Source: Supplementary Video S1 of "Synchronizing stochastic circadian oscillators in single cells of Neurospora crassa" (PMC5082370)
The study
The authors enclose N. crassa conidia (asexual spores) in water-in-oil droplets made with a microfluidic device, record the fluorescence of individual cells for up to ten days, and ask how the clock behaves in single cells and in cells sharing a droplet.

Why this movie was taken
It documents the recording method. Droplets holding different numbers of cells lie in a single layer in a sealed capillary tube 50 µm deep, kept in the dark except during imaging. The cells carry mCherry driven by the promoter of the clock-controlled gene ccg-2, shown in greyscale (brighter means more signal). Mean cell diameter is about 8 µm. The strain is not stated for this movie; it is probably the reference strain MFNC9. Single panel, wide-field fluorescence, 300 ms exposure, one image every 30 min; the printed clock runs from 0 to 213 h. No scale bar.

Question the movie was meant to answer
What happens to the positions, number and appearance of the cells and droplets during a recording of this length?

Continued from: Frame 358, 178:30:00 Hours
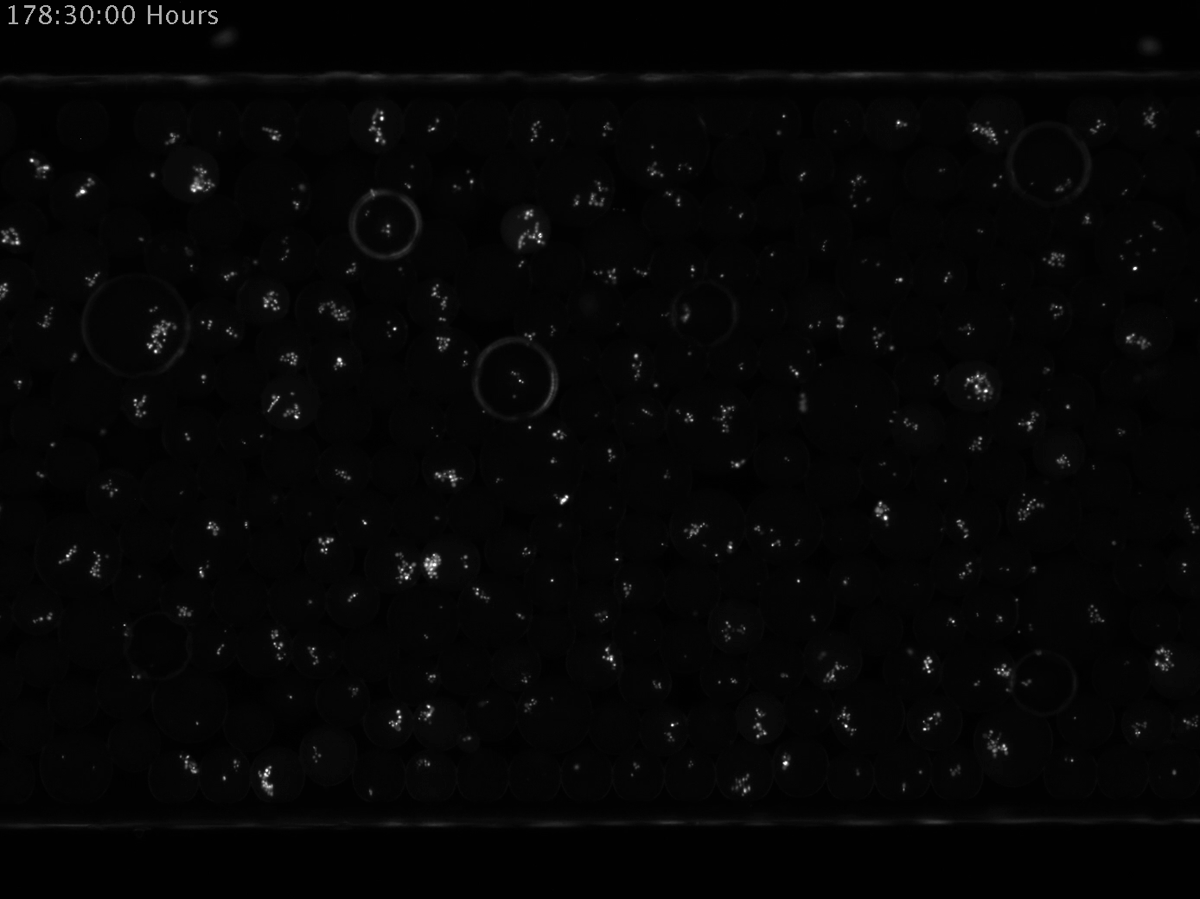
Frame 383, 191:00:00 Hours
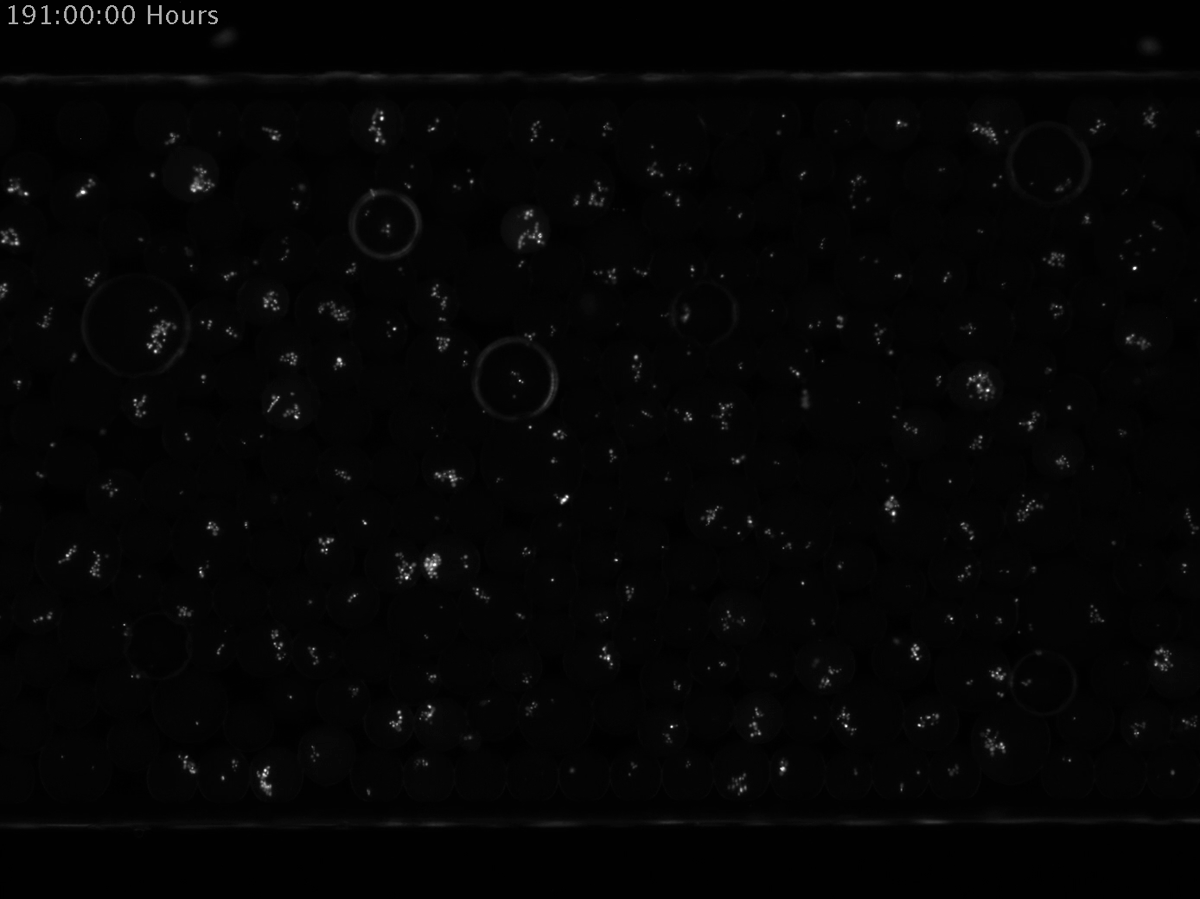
The droplet layer right of centre repacks abruptly between 188 and 188.5 h, moving several clumps by up to a few cell diameters in different directions. Droplets move into the gap left beside the compartment formed by the merger at 176 h, so the layer was probably relaxing a packing defect. No new merger is visible, and the conidia travel with their droplets, their groups largely intact.

The conidia stay arrested to 191 h, with no germ tubes or evident division. The clump near the left edge makes about one and a half more laps, from the inward side down, outward, up past the wall side and round again, at about 8.5 h per lap. That is slower than before, so the drive fluctuates but persists.

Cells dim by about 15% and the cell-free wall by 11%, so the slow loss of mCherry continues. Two single conidia right of centre dim abruptly near 180 to 181 h. The bright conidium near the right edge dims less than most, as it has throughout, so sustained reporter synthesis or unusually slow mCherry loss is more likely than a peak of clock output.

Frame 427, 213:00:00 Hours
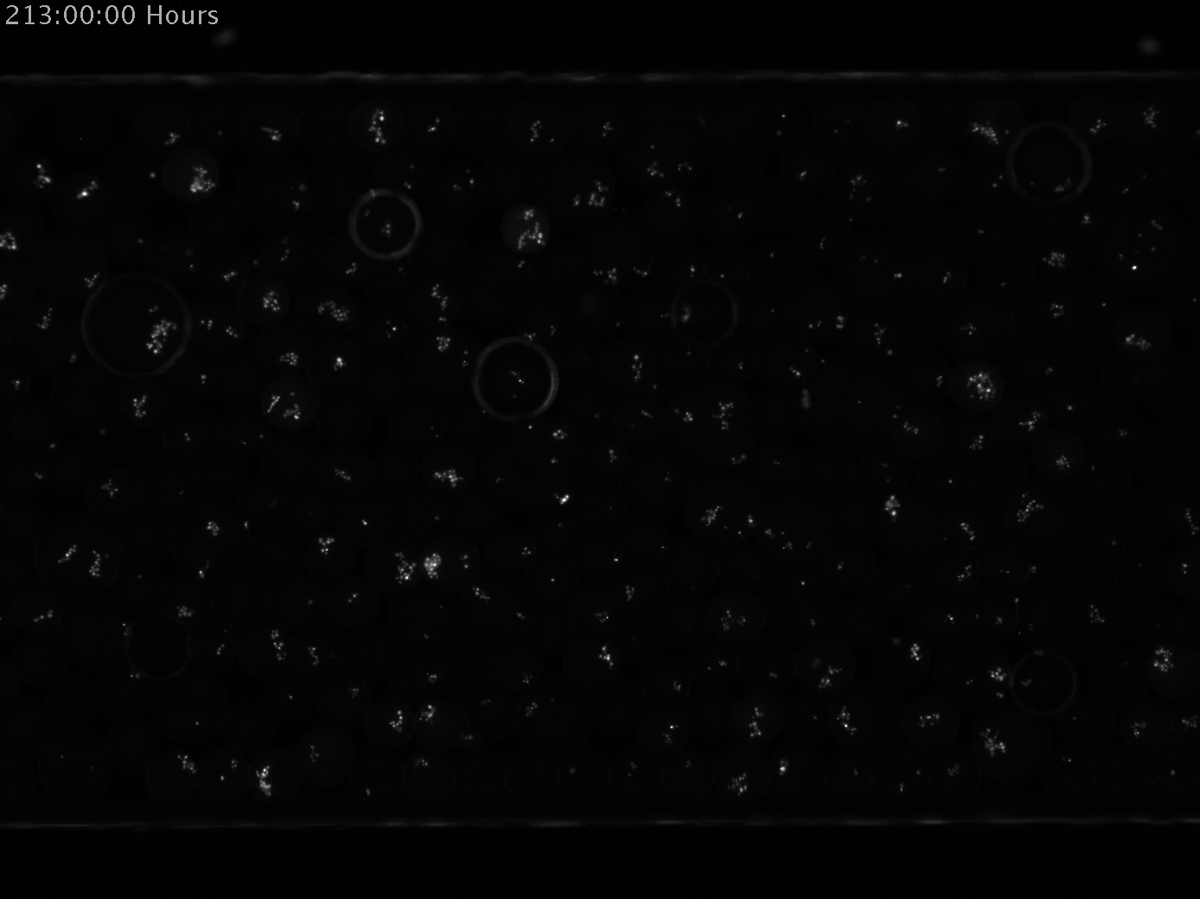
The conidia finish nearly nine days, almost ten nominal clock cycles, still compact, with no germ tubes or evident division. The medium has apparently held them in arrest throughout. The droplets that jumped before 191 h now hold their places, so that repacking has ended and most cells can again be followed individually.

The clump near the left edge still circles, but more slowly. It returns to the lower side of its path by about 202 h, a lap of roughly 11 h, then passes outward and up to the inward side, hardly moving after 209.5 h. The drive is probably weakening, though the slowing near 155 h proved temporary.

Cells dim by a further 18%, the cell-free wall by 13%. Relative to the wall, the typical clump has now lost about a third of its starting mCherry signal, smoothly and without circadian swings, as bleaching or declining synthesis would do. Several single conidia also dim abruptly, near 193, 195 and 212 h, probably by leaking or dying. The bright conidium near the right edge keeps its signal. Overall, the recording preserves most cells' identities despite local droplet movement, but visible brightness alone does not establish a rhythm.

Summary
In Neurospora, FRQ protein represses its own activator, the White Collar complex, in a loop of about 22 h that drives outputs such as ccg-2. Here mCherry reports that output in conidia confined to oil-separated droplets. From 0 to 213 h, almost ten nominal cycles, the conidia stay compact, with no visible germ tubes or evident division. The medium probably restrains growth, perhaps through limited carbon, while still allowing gene expression.

Droplets keep most groups in place, but some neighbours merge, probably near 1.5 h and clearly at 30.5, 32 and 176 h, and the layer repacks around them. It also shifts at the left edge from 73.5 h and right of centre at 188.5 h. From 89 h one clump circles inside its droplet near the left edge, nearly stopping after 209.5 h. Single conidia lose their mCherry abruptly, some filling their droplet with haze at that moment. The shared rises and falls in brightness, including the step at 125.5 h, appear equally in the cell-free capillary wall, so they are illumination. Relative to the wall, the typical clump declines smoothly by about a third, with no shared rhythm.

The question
The movie answers this clearly for appearance and most positions, and partly for number. Comparing 0, 46.5, 128 and 213 h, the living conidia remain compact and most clumps keep their arrangement and neighbours. The exceptions are the mergers, the local repackings and the circling clump. No division is visible, and the clumps gained at the left edge (73 to 89 h) were carried in. Roughly twenty conidia dim abruptly, probably by leaking or dying, so the number of reporting cells falls slightly. Exact counts are not possible, because cells overlap, dim and cross the edge. Most droplets persist as separate compartments, but each merger removes one and can put cells that were apart into shared medium, which matters when droplets are sorted by cell number. Cells and older bright rims dim, while a few droplets gain rims or haze.

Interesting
The circling clump takes roughly 6 to 12 h per lap, always in one direction, and turns once on itself per lap in the stretch from 100 to 124 h. Non-motile conidia must be carried, probably by rotation of the droplet or its whole contents; I am fairly sure of that but not of its cause. Tracer beads in droplets and oil, with varied surfactant, would test this.

Single conidia lose signal within half an hour as their droplet becomes hazy, most clearly at 38, 54.5 and 62.5 h. Membrane failure and release of soluble mCherry is the best explanation, and I am fairly confident of it. Some rims, near the upper wall by 5.5 h and around a large clump by 107.5 h, may be released protein collecting at the interface, but shape and focus could contribute. A viability dye and droplets loaded with purified mCherry would help.

The absence of a shared rhythm does not mean absent clocks. Isolated conidia in such droplets have been reported to keep rhythms of about 21 h at different phases that cancel in the average (PMC12848316). One conidium near the right edge keeps its brightness from start to end while most fade, perhaps through high reporter synthesis or slow mCherry loss. Single-cell traces corrected for illumination, a second constitutive reporter and a frq-null control could separate clock output from general expression, bleaching and focus.

